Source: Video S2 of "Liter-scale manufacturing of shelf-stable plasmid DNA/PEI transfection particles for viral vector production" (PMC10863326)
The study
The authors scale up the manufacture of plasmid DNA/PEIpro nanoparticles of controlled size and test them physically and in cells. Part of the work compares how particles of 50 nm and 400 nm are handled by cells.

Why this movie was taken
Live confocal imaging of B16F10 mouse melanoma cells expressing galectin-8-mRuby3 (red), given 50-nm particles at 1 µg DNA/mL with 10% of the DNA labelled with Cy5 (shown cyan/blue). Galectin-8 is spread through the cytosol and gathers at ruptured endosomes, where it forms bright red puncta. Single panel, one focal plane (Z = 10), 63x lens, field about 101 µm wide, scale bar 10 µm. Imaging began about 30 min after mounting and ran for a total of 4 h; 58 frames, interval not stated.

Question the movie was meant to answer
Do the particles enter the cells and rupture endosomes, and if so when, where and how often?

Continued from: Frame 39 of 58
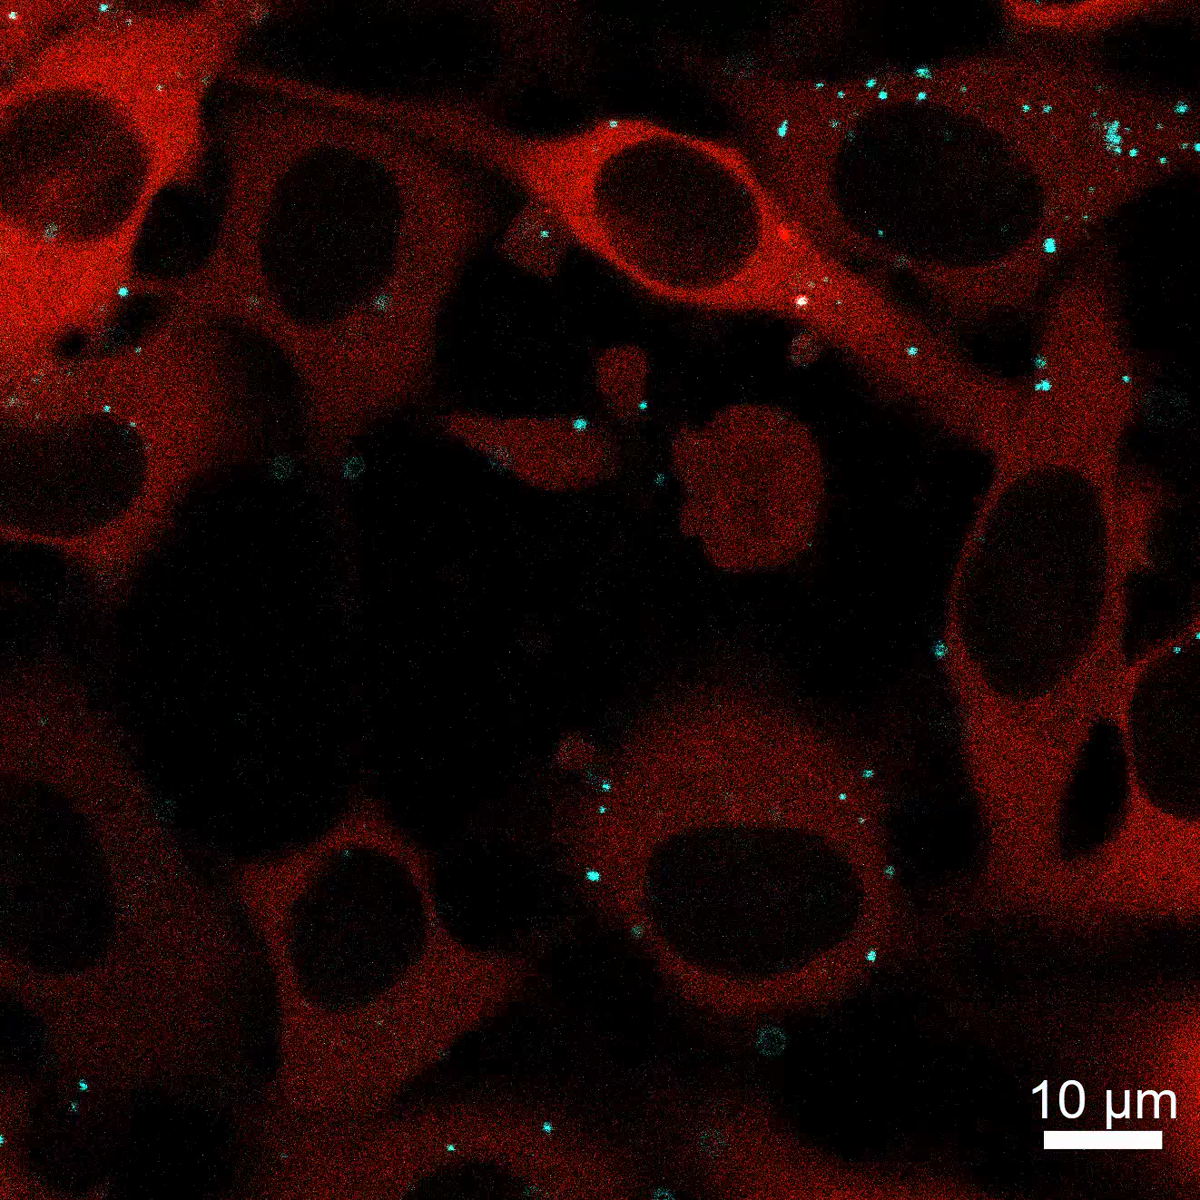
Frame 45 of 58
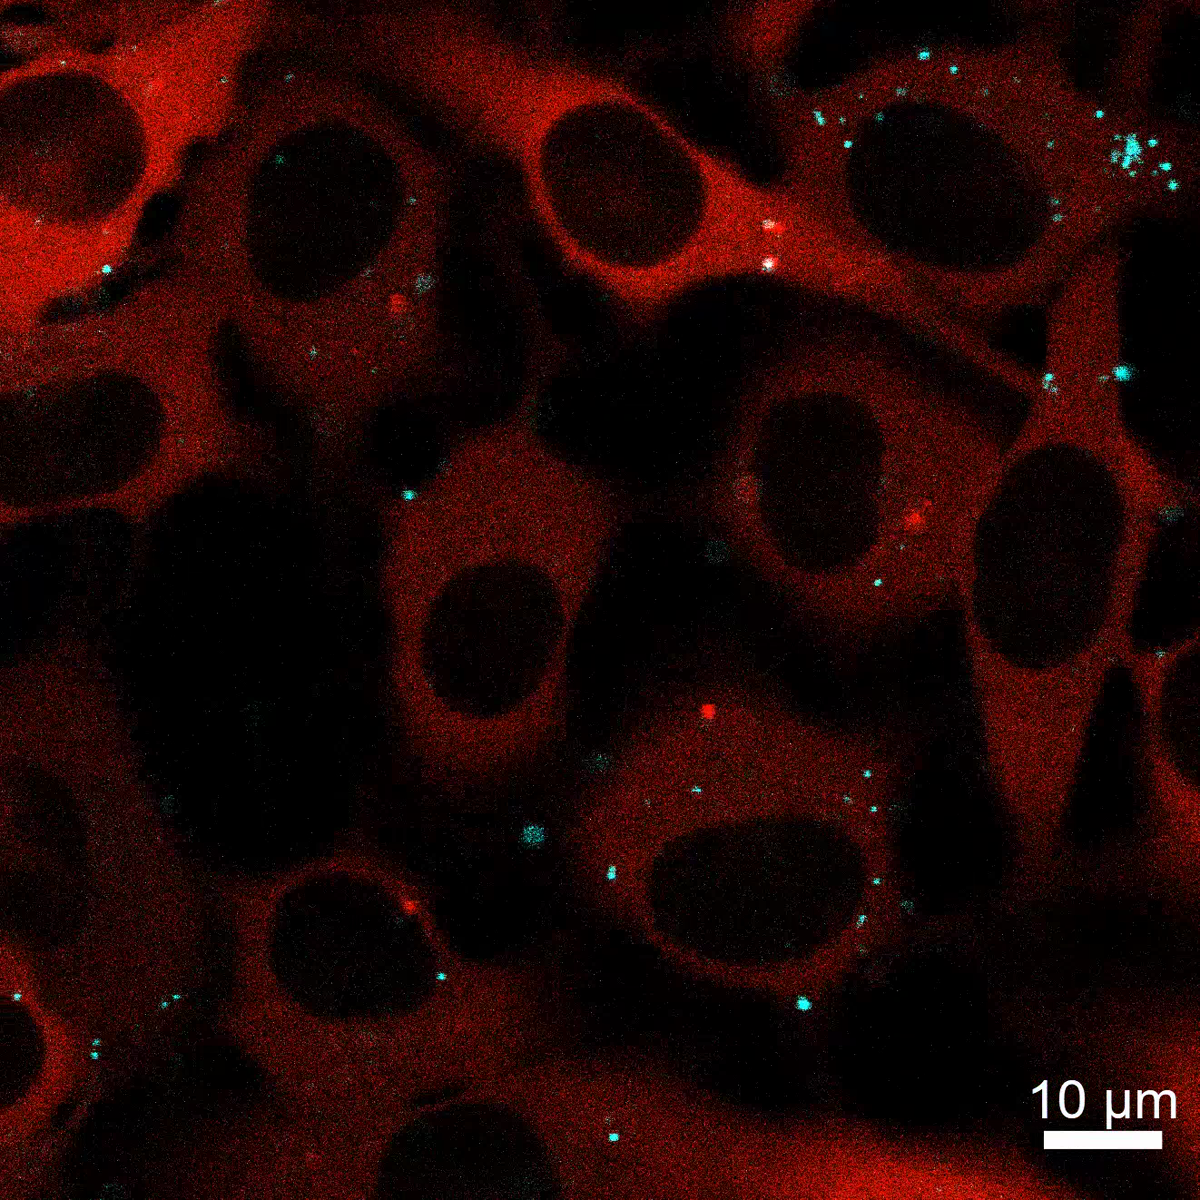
The central cell did divide: both daughters survive and rebuild nuclei, so apoptotic fragmentation can be dropped. They respread within one frame as angular cells touching at a narrow neck, which thins to a faint thread as they part. Galectin-8 dims in both nuclear zones two frames later and is sharply excluded by the end, repeating the first division's sequence.

The right daughter forms a galectin-8 punctum before its nucleus clears, and it persists for five frames, briefly as an irregular cluster about 2 µm across, perhaps several damaged endosomes together. Cy5-DNA stays several micrometres away; because only 10% of the DNA is labelled, the responsible particle may be dark.

Endosome damage is now spread over more cells. A strongly coated compartment about 2 µm long, with Cy5 beside it, appears in the upper bright cell's process and shifts about 5 µm outward and back over three frames; a similar one then lies about 8 µm nearer the nucleus, probably carried inward. By the end this cell holds puncta about 3 µm apart that overlap Cy5. The upper daughter of the first division regains one, with Cy5 nearby. The first division's lower daughter and the large dim cell show compact puncta for the first time, and a cell at the lower edge shows one briefly, all without overlapping Cy5. The large Cy5 cluster in the upper-right cell still lacks a galectin-8 coat.

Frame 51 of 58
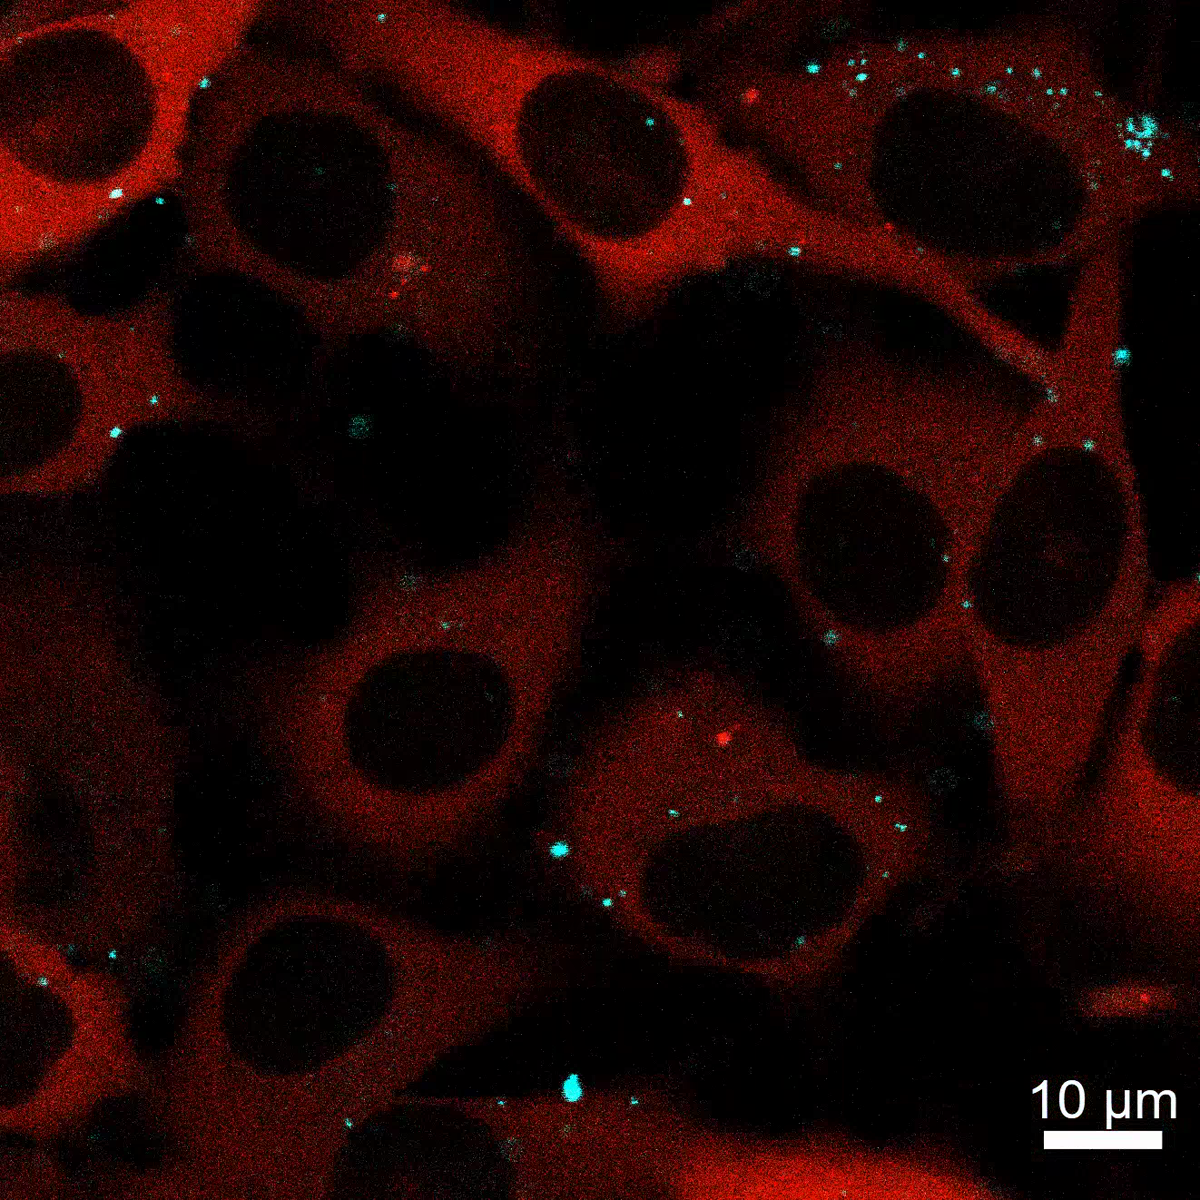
Endosome damage continues in cells already affected, but individual galectin-8 signals differ in how long they last. The large dim cell below the central pair keeps galectin-8 puncta through every frame, roughly 25 min if evenly spaced, alternating between one punctum and a close pair without clear Cy5 overlap. Several damaged vesicles probably linger and jostle there. The right daughter of the second division loses its prominent punctum within one frame and shows only a smaller one for the next few frames. The first division's lower daughter keeps its punctum beside the nucleus for two more frames, and the upper bright cell's puncta, some with Cy5, fade over about five frames; clearance and loss of focus look alike here.

In the first division's upper daughter, Cy5-DNA abuts the punctum for one frame before it disappears. About four frames later, several small galectin-8 spots gather within roughly 3 µm near the nucleus, perhaps a fresh burst of rupture or damaged endosomes moving into the plane together. The upper-right cell regains a punctum near its edge, yet its Cy5 cluster stays uncoated.

The second pair of daughters migrates apart, their nuclei separating by about 9 µm more, while widening gaps show neighbours loosening their contacts.

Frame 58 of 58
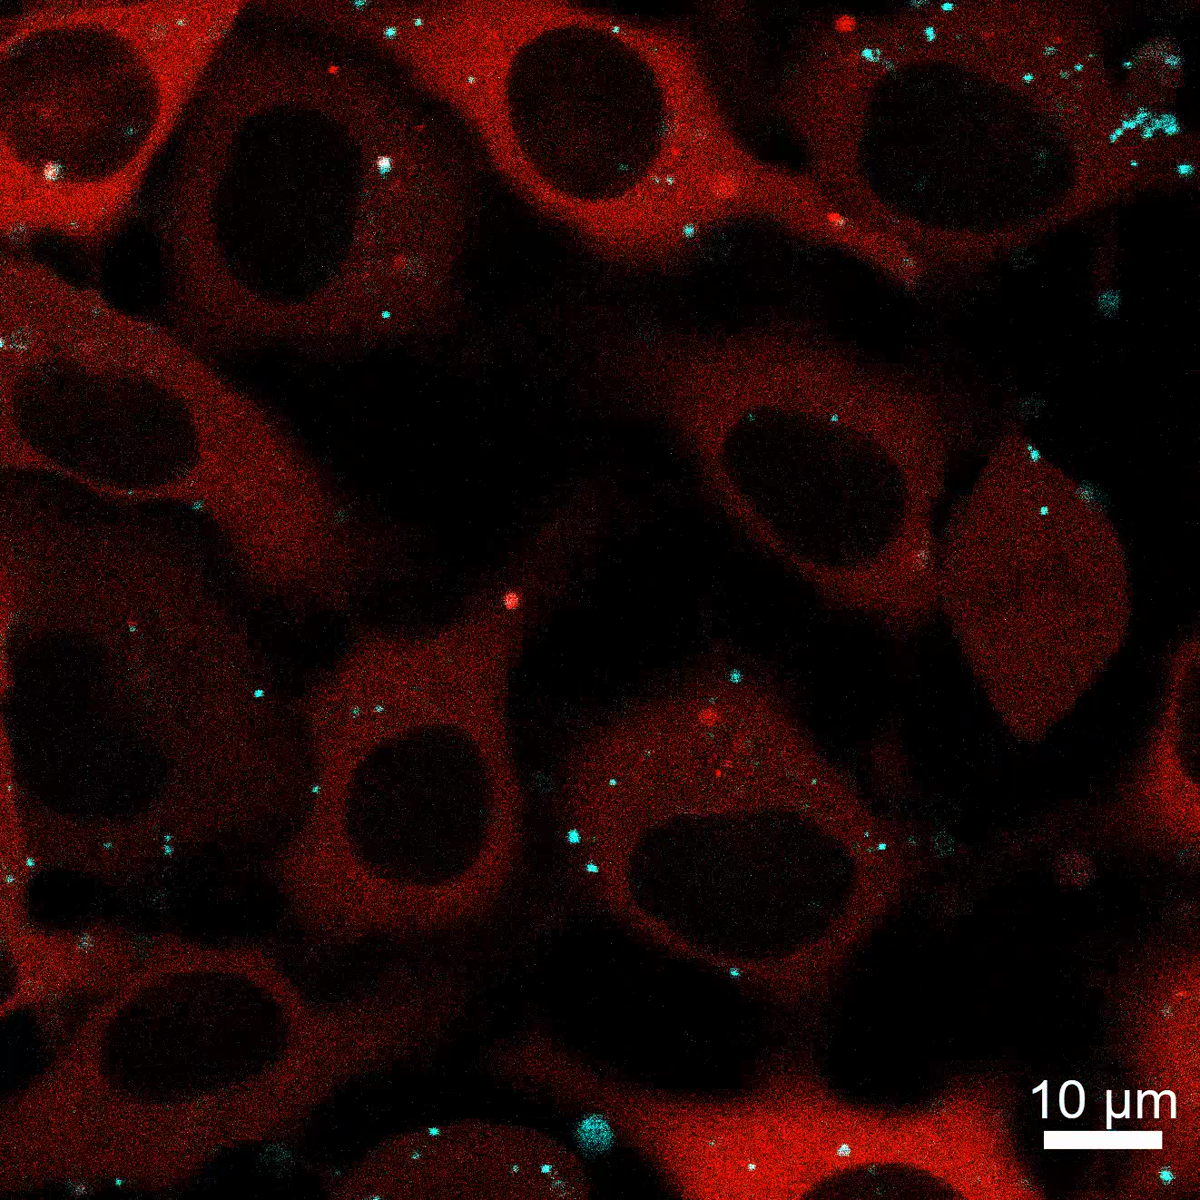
Endosome rupture now reaches its highest level of the recording: seven to twelve galectin-8 puncta lie in the plane at once, against about four to six over the preceding interval. The upper-right cell changes most. Two bright puncta, one close to its nucleus, persist there for four frames and at least one thereafter, some beside Cy5, while its large Cy5 cluster remains uncoated. The first division's upper daughter holds several puncta, including one strong galectin-8/Cy5 overlap, and the left daughter gains one at its pointed tip. The right daughter's punctum meets Cy5-DNA within a frame, fades, then brightens again with Cy5 about 2 µm away. The upper bright cell retracts its process by roughly 15 µm, apparently drawing a punctum with Cy5 nearby about 11 µm inward. DNA release into the cytosol remains undemonstrated.

A third cell, the right-hand neighbour of the second division's right daughter, probably enters mitosis. Its nucleus fills with galectin-8 within one frame interval, and the cell withdraws its long upper process and contracts to a smooth lens about 15 by 26 µm. Cy5 particles stay at its retracting tip. It does not divide before recording ends, so mitosis is inferred from the earlier two; loss of the nucleus from the plane remains possible.

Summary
Galectin-8 patrols the cytosol of these melanoma cells and binds luminal glycans exposed when an endosome breaks, so each punctum reports membrane damage. Times assume evenly spaced frames, about 4.2 min apart, counted from the start of imaging. At first galectin-8 was smooth, and Cy5-DNA lay mainly along cell margins. The first convincing punctum was clear by about 20 min (frame 6) and overlapped Cy5 by about 35 min (frame 9). Further puncta appeared near the central cell's nucleus from about 40 min, some apparently moving along its cytoplasm, probably on microtubules, and one stayed in the bright left cell from about 1.1 to 1.6 h. Cy5 spots over cells roughly doubled in the first hour, then rose slowly. From about 1.7 h puncta spread to more cells. One in the upper bright cell lasted about 55 min (frames 30–43); others vanished quickly through clearance, dispersal or loss of focus. Puncta were most numerous in the last half hour.

Meanwhile cells migrated and retracted processes. Two divided, at about 1.7 h and 2.7 h, and their daughters rebuilt galectin-8-excluding nuclei. A third had probably entered mitosis by the end.

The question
Largely answered for whether, when and where, only roughly for how often. Particles associate with cells throughout, and galectin-8/Cy5 overlaps (frames 9, 27, 39, 58) support uptake followed by endosome rupture. Rupture was visible from about 20 min of imaging, so roughly 50 min after mounting. About 0–2 puncta lay in the plane at once until about 1.8 h, mostly 1–6 until about 3.5 h, and 7–12 afterwards (frames 52–58). They occurred in thin processes and beside nuclei. Most cells eventually showed them, but most Cy5 spots stayed uncoated.

True frequency cannot be given: one plane misses events, 90% of the DNA is unlabelled, and uncoated spots may be outside the cell. No untreated control is shown and DNA release is undemonstrated. The paper's companion recording, which its text links to 400-nm particles, shows different cells and reaches a similar or higher number of puncta about two thirds of the way through, which supports the 50-nm identity here.

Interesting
First, the upper-right cell's Cy5 cluster grows until about frame 41 and never gains a clear galectin-8 coat, although bright puncta form elsewhere in that cell (frames 25–30, 52–58). It may remain on the surface or in intact compartments. The observation is fairly secure, the cause unknown. Quenching extracellular Cy5, with a membrane dye and z-stacks, would separate these.

Second, many puncta have no visible Cy5, including the longest-lived one after frame 33, and galectin-8 sometimes gathers before Cy5 overlaps it (frames 6–9). The cargo may be unlabelled or out of plane, or carrier and DNA may part. With lipid nanoparticles, many damaged endosomes hold no detectable RNA [PMC12217163]; whether PEI particles behave alike is a guess. Fully labelled DNA, labelled PEI and fast volumetric imaging would test it.

Third, both divisions were followed by puncta in a daughter before its nucleus had sharply cleared (frames 27 and 41), while the rounded cells showed no clear puncta. Rupture may resume at mitotic exit, or damage may be inherited; chance is possible with two divisions. In HeLa cells transfected with a lipid reagent, plasmid enters nuclei as they re-form at telophase [PMC8776997], so damage at this time could matter for delivery. Synchronised cells with a chromatin marker, with and without particles, could test this.

